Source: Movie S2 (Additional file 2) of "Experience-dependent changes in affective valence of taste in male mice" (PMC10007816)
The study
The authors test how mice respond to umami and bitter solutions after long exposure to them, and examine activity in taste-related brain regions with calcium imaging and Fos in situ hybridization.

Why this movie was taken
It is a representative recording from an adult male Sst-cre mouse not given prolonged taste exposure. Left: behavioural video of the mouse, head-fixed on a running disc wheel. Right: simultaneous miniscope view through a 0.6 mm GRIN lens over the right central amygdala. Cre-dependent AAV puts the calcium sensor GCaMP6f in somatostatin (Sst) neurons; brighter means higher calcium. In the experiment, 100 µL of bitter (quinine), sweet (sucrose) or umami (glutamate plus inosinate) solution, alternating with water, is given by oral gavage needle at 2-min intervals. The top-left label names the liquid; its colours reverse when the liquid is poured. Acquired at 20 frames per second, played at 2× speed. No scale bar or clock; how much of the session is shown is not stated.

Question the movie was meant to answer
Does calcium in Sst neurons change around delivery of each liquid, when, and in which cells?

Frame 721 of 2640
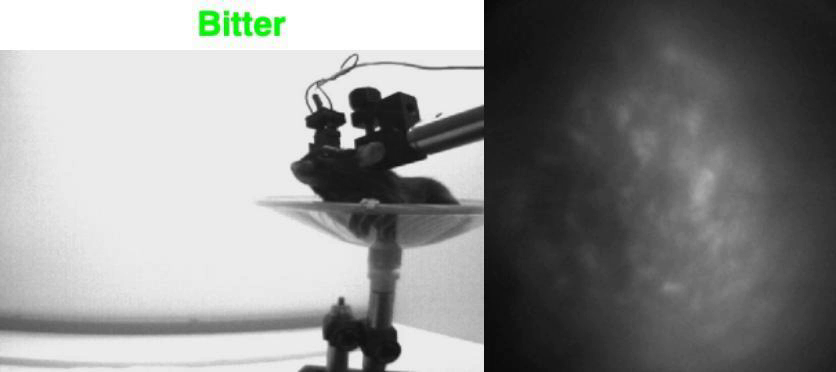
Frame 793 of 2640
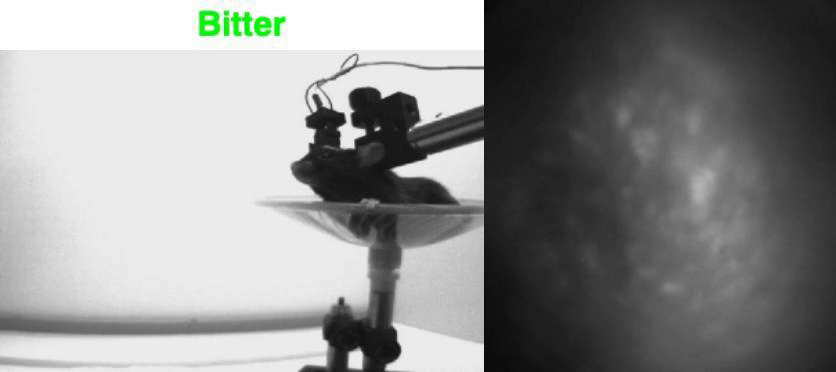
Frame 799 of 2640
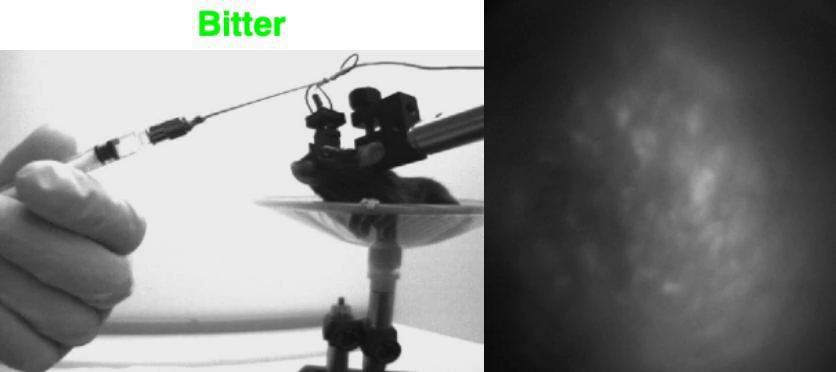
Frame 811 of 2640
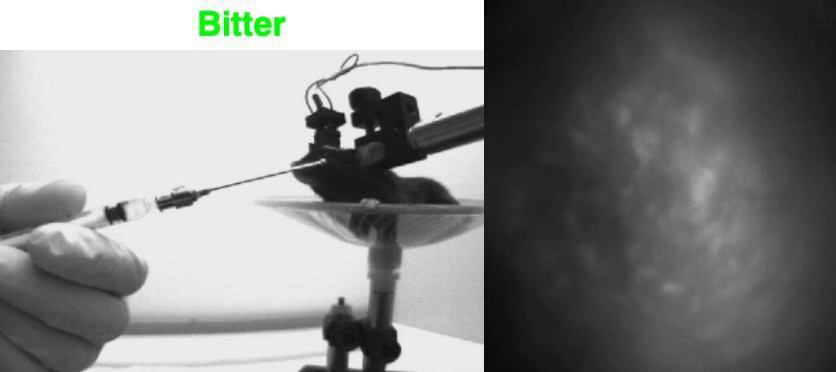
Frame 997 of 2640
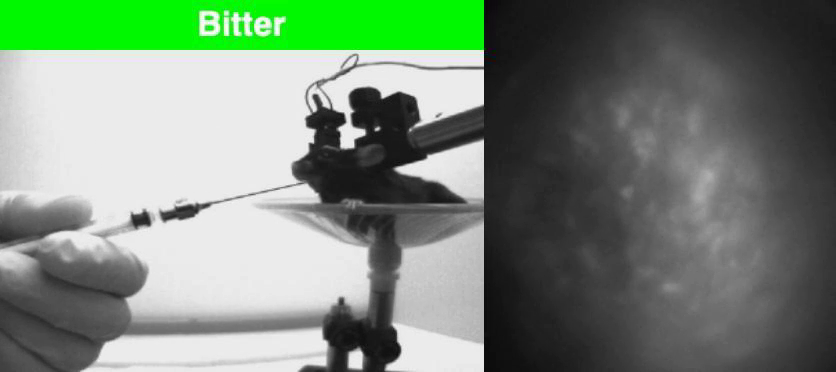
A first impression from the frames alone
Quinine recruits one Sst subset, while sucrose and umami share another. Seen: the main quinine cells stay near baseline with the other liquids, and umami largely re-engages the cells active with sucrose. Known: all labelled cells express Sst, so the division lies within one marker class. Inference: the shared set could follow appetitive value, swallowing or internal state. Order is an equally live explanation, because sucrose and umami are adjacent late clips and quinine is earlier. A slowly drifting active ensemble would give the same grouping.

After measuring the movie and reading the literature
Bitter and sweet/savoury tastes light different amygdala cells
In one mouse, the cells that bitter liquid lit most strongly stayed quiet with sweet and savoury liquids, and a few other cells answered both of those; the paper itself already reports this partial sharing in somatostatin cells pooled from four mice.

What cannot be tested comes first: this movie shows each liquid once, in one mouse, so repeatability and order cannot be settled from it.

The bitter half of the observation stands. Ten of 52 regions respond strongly to quinine; none responds strongly to sucrose or water and one does to umami. The main ones begin 16 to 36 frames after label reversal and are near baseline otherwise. The dimmer upper cell behaves the same. Image movement is at most 0.2 pixel.

The sweet-umami half is weaker than described. Responses to the two liquids correlate at 0.77 across regions and this does not rest on a single cell. But only two regions pass strictly for both, out of three sweet and seven umami regions, so umami also engages cells that sucrose does not. Of the four cells named by the reader, the group tip and edge patch respond to both in the mean; the bright-side upper cell gives brief peaks; the lower central spot is also active before pouring. At a loose threshold, bitter and umami share ten regions, above chance, which goes against a clean division.

Is this drift? Bitter-sweet and sweet-umami pairs are equally spaced in the schedule, and three cycles were run; bitter responses recur over trials. Drift is therefore unlikely in the full data, although order was fixed. Is it state? With no needle in view, all four named sweet-umami cells peaked together once, near frame 1411, but they were not co-active in the other two no-needle windows. Swallowing and licking could not be measured.

The source paper already reports the finding. One-third of sweet-responsive and one-fifth of umami-responsive somatostatin neurons respond to the other liquid, described as attractive tastants. The Venn diagram shows 7 sweet-umami, 2 umami-bitter and 1 sweet-bitter cells of 191. Compared with chance by me, 7 against 3.7 is borderline (P=0.054), and the low bitter overlaps are no lower than sparse responding predicts. The Prkcd movie shows no sweet-umami sharing.

Nearby work reports valence-selective central amygdala cells and quinine recruiting cells not recruited by sucrose. Seen here is which somatostatin regions brighten in one mouse; that positive value causes the sharing is untested. The result is real for strong bitter cells, modest for sweet-umami sharing, and already published in the source.

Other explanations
1) Chance overlap of sparse responses explains the apparent division (about 25-30%). For: the near-chance counts above. Against: sweet-umami r=0.77 with none of 5000 permutations as high.
2) State, movement, swallowing or arousal drives the sweet-umami cells (about 20%, may coexist). For: with no needle in view, all 4 of 4 named sweet/umami cells peak together at frame 1411-1416; their mean pairwise correlation in 43 no-needle samples is 0.54 against 0.00 with bitter cells (random sets, p=0.0008). Against: that is one event; without the sweet clip it is -0.07 (p=0.76), and the set was picked for responding alike. Body-motion correlation is mostly below 0.35, up to 0.5. Licking and swallowing not measured. Sweet onsets in the tip, edge and upper cells lag label reversal by 71-176 frames, against 16-31 for umami.
3) Drift of the active set with time (about 10%). For: fixed order. Against: in Fig. 2A bitter-sweet, sweet-umami and umami-bitter are all 4 min apart over three cycles, yet bitter-sweet sharing is 0 of 10. The cycle of each clip is not stated, so the movie alone cannot exclude it.
4) Image shift, focus or bleaching (under 3%): at most 0.2 px shift.

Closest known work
PMC10007816 (source, opened): the same result in the same cell class, four Sst mice; nothing of the main finding is left as new. PMC11723578 (passages opened; abstract): single-cell central amygdala imaging, about 65% of cells encode outcome valence; same idea of separate positive and negative cells, but food and aversive conditioning, not taste qualities. PMC13616905 (passages opened): CeM two-photon imaging, quinine mainly engages DRD2 cells, particularly those not recruited by sucrose; same sucrose-quinine split, other cell classes, no umami. PMC13005817 (not opened, abstract only): Fos after intra-oral quinine, sucrose or water; no within-cell overlap.

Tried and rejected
Pixel-map correlation as main evidence: rejected, no-liquid maps reach 0.46. Body motion as driver: mostly weak, one value 0.5. One cell making the sweet-umami correlation: rejected. Spontaneous co-activity as a stable property: not supported beyond one event. Active exclusion of bitter cells: not distinguishable from sparse chance overlap. Prkcd movie as a repeat: other cell type, no sharing.

